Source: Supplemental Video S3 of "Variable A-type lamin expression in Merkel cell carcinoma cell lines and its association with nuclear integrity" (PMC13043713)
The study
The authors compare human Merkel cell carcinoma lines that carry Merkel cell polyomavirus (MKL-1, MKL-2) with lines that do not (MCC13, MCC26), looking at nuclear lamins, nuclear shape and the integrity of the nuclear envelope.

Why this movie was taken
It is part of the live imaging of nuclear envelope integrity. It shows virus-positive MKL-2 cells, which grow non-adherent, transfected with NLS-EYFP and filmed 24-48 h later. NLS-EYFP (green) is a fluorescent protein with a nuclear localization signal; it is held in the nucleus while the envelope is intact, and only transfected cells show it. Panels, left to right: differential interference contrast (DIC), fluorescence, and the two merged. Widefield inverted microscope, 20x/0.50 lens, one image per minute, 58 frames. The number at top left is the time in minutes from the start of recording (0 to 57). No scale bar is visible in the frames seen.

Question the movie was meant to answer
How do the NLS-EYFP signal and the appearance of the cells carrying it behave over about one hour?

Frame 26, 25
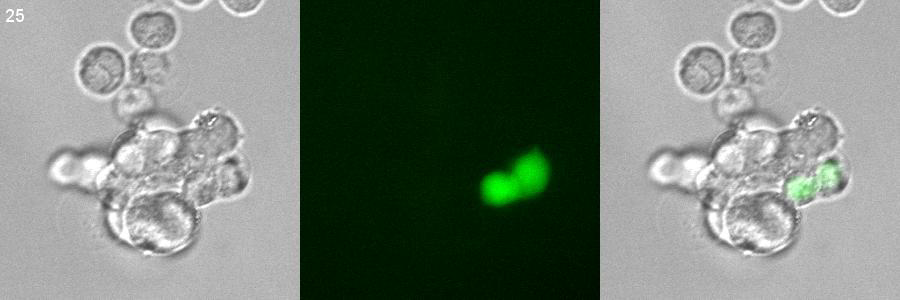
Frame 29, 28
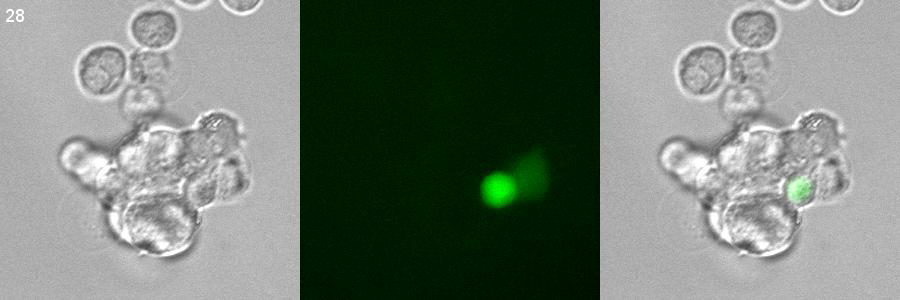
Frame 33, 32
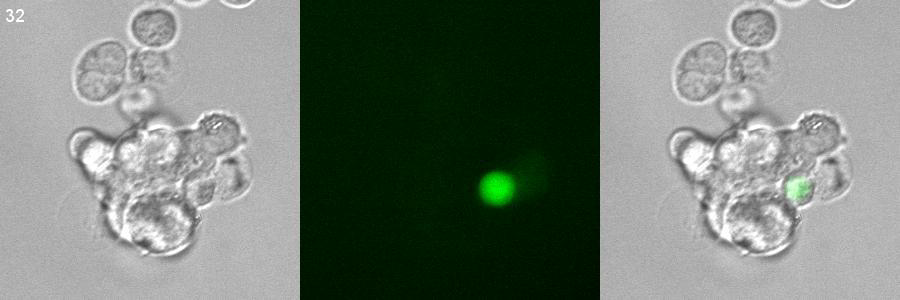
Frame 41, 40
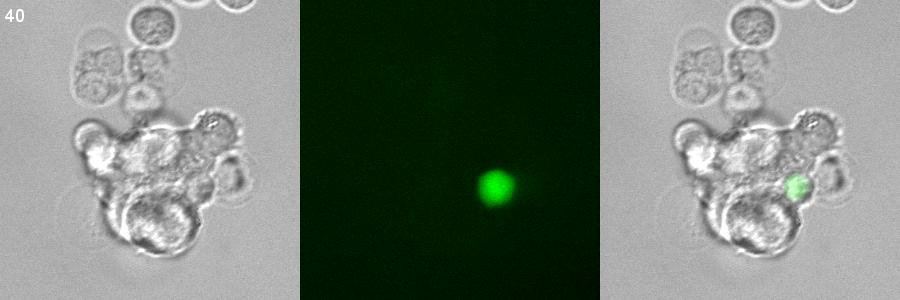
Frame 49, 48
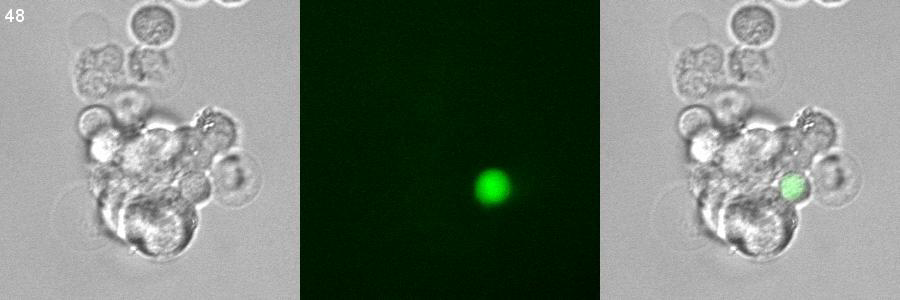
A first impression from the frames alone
The large balloon inflates after the reporter has already leaked away, suggesting a size-selective membrane leak. Most NLS-EYFP is gone by about frame 33, yet the lifted margin expands fastest from about frames 40 to 45 and then holds a smooth round outline. Osmotic ballooning needs solutes that stay inside. A membrane that has passed a small fluorescent protein but still inflates minutes later could have pores that retain larger macromolecules, or could have partly resealed. Gasdermin- or MLKL-type injury followed by ballooning is one candidate; nonspecific oncosis is another. Seen: the order of signal loss and expansion. Inference: pore size or resealing.

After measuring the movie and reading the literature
Dying cancer cell balloons after its contents leak
One dying Merkel cell carcinoma cell lost nearly all of its fluorescent protein within about ten minutes, and minutes later its membrane swelled into a lasting balloon; what kind of hole it had was not tested.

No test of pore size, resealing or death pathway exists in these movies, so the proposed size-selective leak can be neither shown nor excluded. What can be checked is the order of events in one labelled MKL-2 cell.

That cell's NLS-EYFP holds until frame 26, then falls along one exponential with a half-time of 2.1 min, to 14% at frame 33 and about 6% at frame 40. The inner labelled cell stays bright, so bleaching or focus is unlikely. The outline moves in two steps. At frames 24-29, as loss begins, the margin moves and lifts at north-east, where a faint rim keeps creeping outward. The east and south margins then stay nearly still until frame 40 and jump by frame 44, raising the sector area from 1.2 to 1.9 times its earlier value. A smooth ring of about 31 pixels radius, near 10 um, persists. "After the leak" therefore holds for the main inflation and fails for its onset.

The order does not repeat in the one other labelled dying cell: in the MKL-1 movie the cell swells with EYFP still inside (saturated and partly merged, so approximate). So the count is 1 of 2 labelled dying cells. In the same field one unlabelled cell pales at frames 29-30 and balloons from about frame 36, which agrees, though loss of contrast is only a proxy for leak. At least one further balloon has no measurable order. Sampled MCC13 and MCC26 frames show no balloon but have no transmitted-light channel.

An inflating closed membrane implies that some material is held back; this is inference. The loss rate corresponds to one hole of roughly 50-250 nm or of order ten gasdermin-sized pores (assumed diffusion). Through so small an opening large complexes leave slowly anyway, so selectivity is not needed. Resealing is untestable because no reporter is left. I favour ordinary necrotic lysis with cortex detachment.

The paper reports loss of EYFP and a translucent, swollen cell; Fig. 8 shows the stages, without a time curve of either. Loss of GFP with enlarging round membrane extrusions, and retention of LDH when lysis is blocked, is known in single pyroptotic macrophages; persistent balloons with size-limited release are known in ferroptosis. What is left as new is one MKL-2 example with a stall before the second step. For this cell, total loss of NLS-EYFP marks plasma-membrane failure, and cannot by itself show that nuclear rupture caused death.

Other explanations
1. Defined size-selective pore (gasdermin D/E or partial NINJ1 lesion). For: swelling with loss of small fluorescent protein is known in pyroptotic macrophages (PMC5682879). Against: no size marker; constant-rate loss fits any fixed opening; not repeated in S4. About 12%, not excluded.
2. Partial reseal before the second step. For: the stall and the closed ring. Against: by f40 almost no EYFP is left to report permeability, so the movie cannot test it. About 5%.
3. MLKL channel. For: swelling. Against: channel swelling should come before protein loss, yet loss and first lift coincide. About 3%.
4. EYFP dimming by acid or chloride without efflux. For: EYFP is sensitive to both (established knowledge). Against: about 95% loss in one exponential with loss of cell contrast; medium near pH 7.4 would dim it only partly (inference). About 3%. Not directly tested.
5. Focus, drift or a neighbour's membrane. Against: shifts of about 1 px at f40-45, inner cell stays bright, ring stays attached to the outer cell. About 2%.

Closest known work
PMC5682879 (opened): nearest. Single pyroptotic macrophages: swelling, scored as rounded membrane extrusions that enlarge, follows dye entry; GFP is lost rapidly 4-5 min after dye entry; with glycine, GFP leaves faster than tdTomato and LDH is kept. Same: loss of a small fluorescent protein with enlarging round membranes. Left as new: one spontaneous example in MKL-2, with a stall and a second inflation step after about 95% loss.
PMC10987646 (opened): large balloons in ferroptosis persist without NINJ1, and proteins released without NINJ1 are smaller. Differs in trigger and cell type.
PMC10307625 (opened): bubble-like herniations persist when NINJ1 is blocked.
PMC10611922 (opened): no size limit for soluble proteins in pyroptosis, organelles retained; speaks against inferring a tight cut-off.
PMC8720079 (opened): dextran passage in secondary necrosis depends on molecular weight; efflux does not need GSDME.
PMC10657445 (opened): NINJ1 loss in secondary necrosis reduces LDH release, not Sytox uptake.
PMC5752838 (opened): review; swelling minimal in pyroptosis, explosive in necroptosis.
PMC12779560 (abstract only): ballooning morphology in SIGLEC12-deficient necroptosis.

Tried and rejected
Automatic rim tracing and circle fit before f43 failed on the faint north-east rim; kymographs and sector area were used, the latter a lower bound. EYFP fractions in checks were disturbed by cell movement, inner-cell glare or a misplaced centre; the a check region was used. In a check the box named ULcell lay below the cell; the other box, over its upper half, gave the contrast drop. In S4, the a check box clipped the cell (sum fell by about a third, area first changed little) and pixels were saturated; in a check the cell was often merged with its neighbour. Where separate, area went from 905-930 to about 1335 while mean fell from about 122 to 90, so retention there is approximate. The EYFP tip at f27-28 as a leak jet was rejected as too dilute to see (inference). A search for gasdermin or MLKL work in Merkel carcinoma cells found nothing on point.

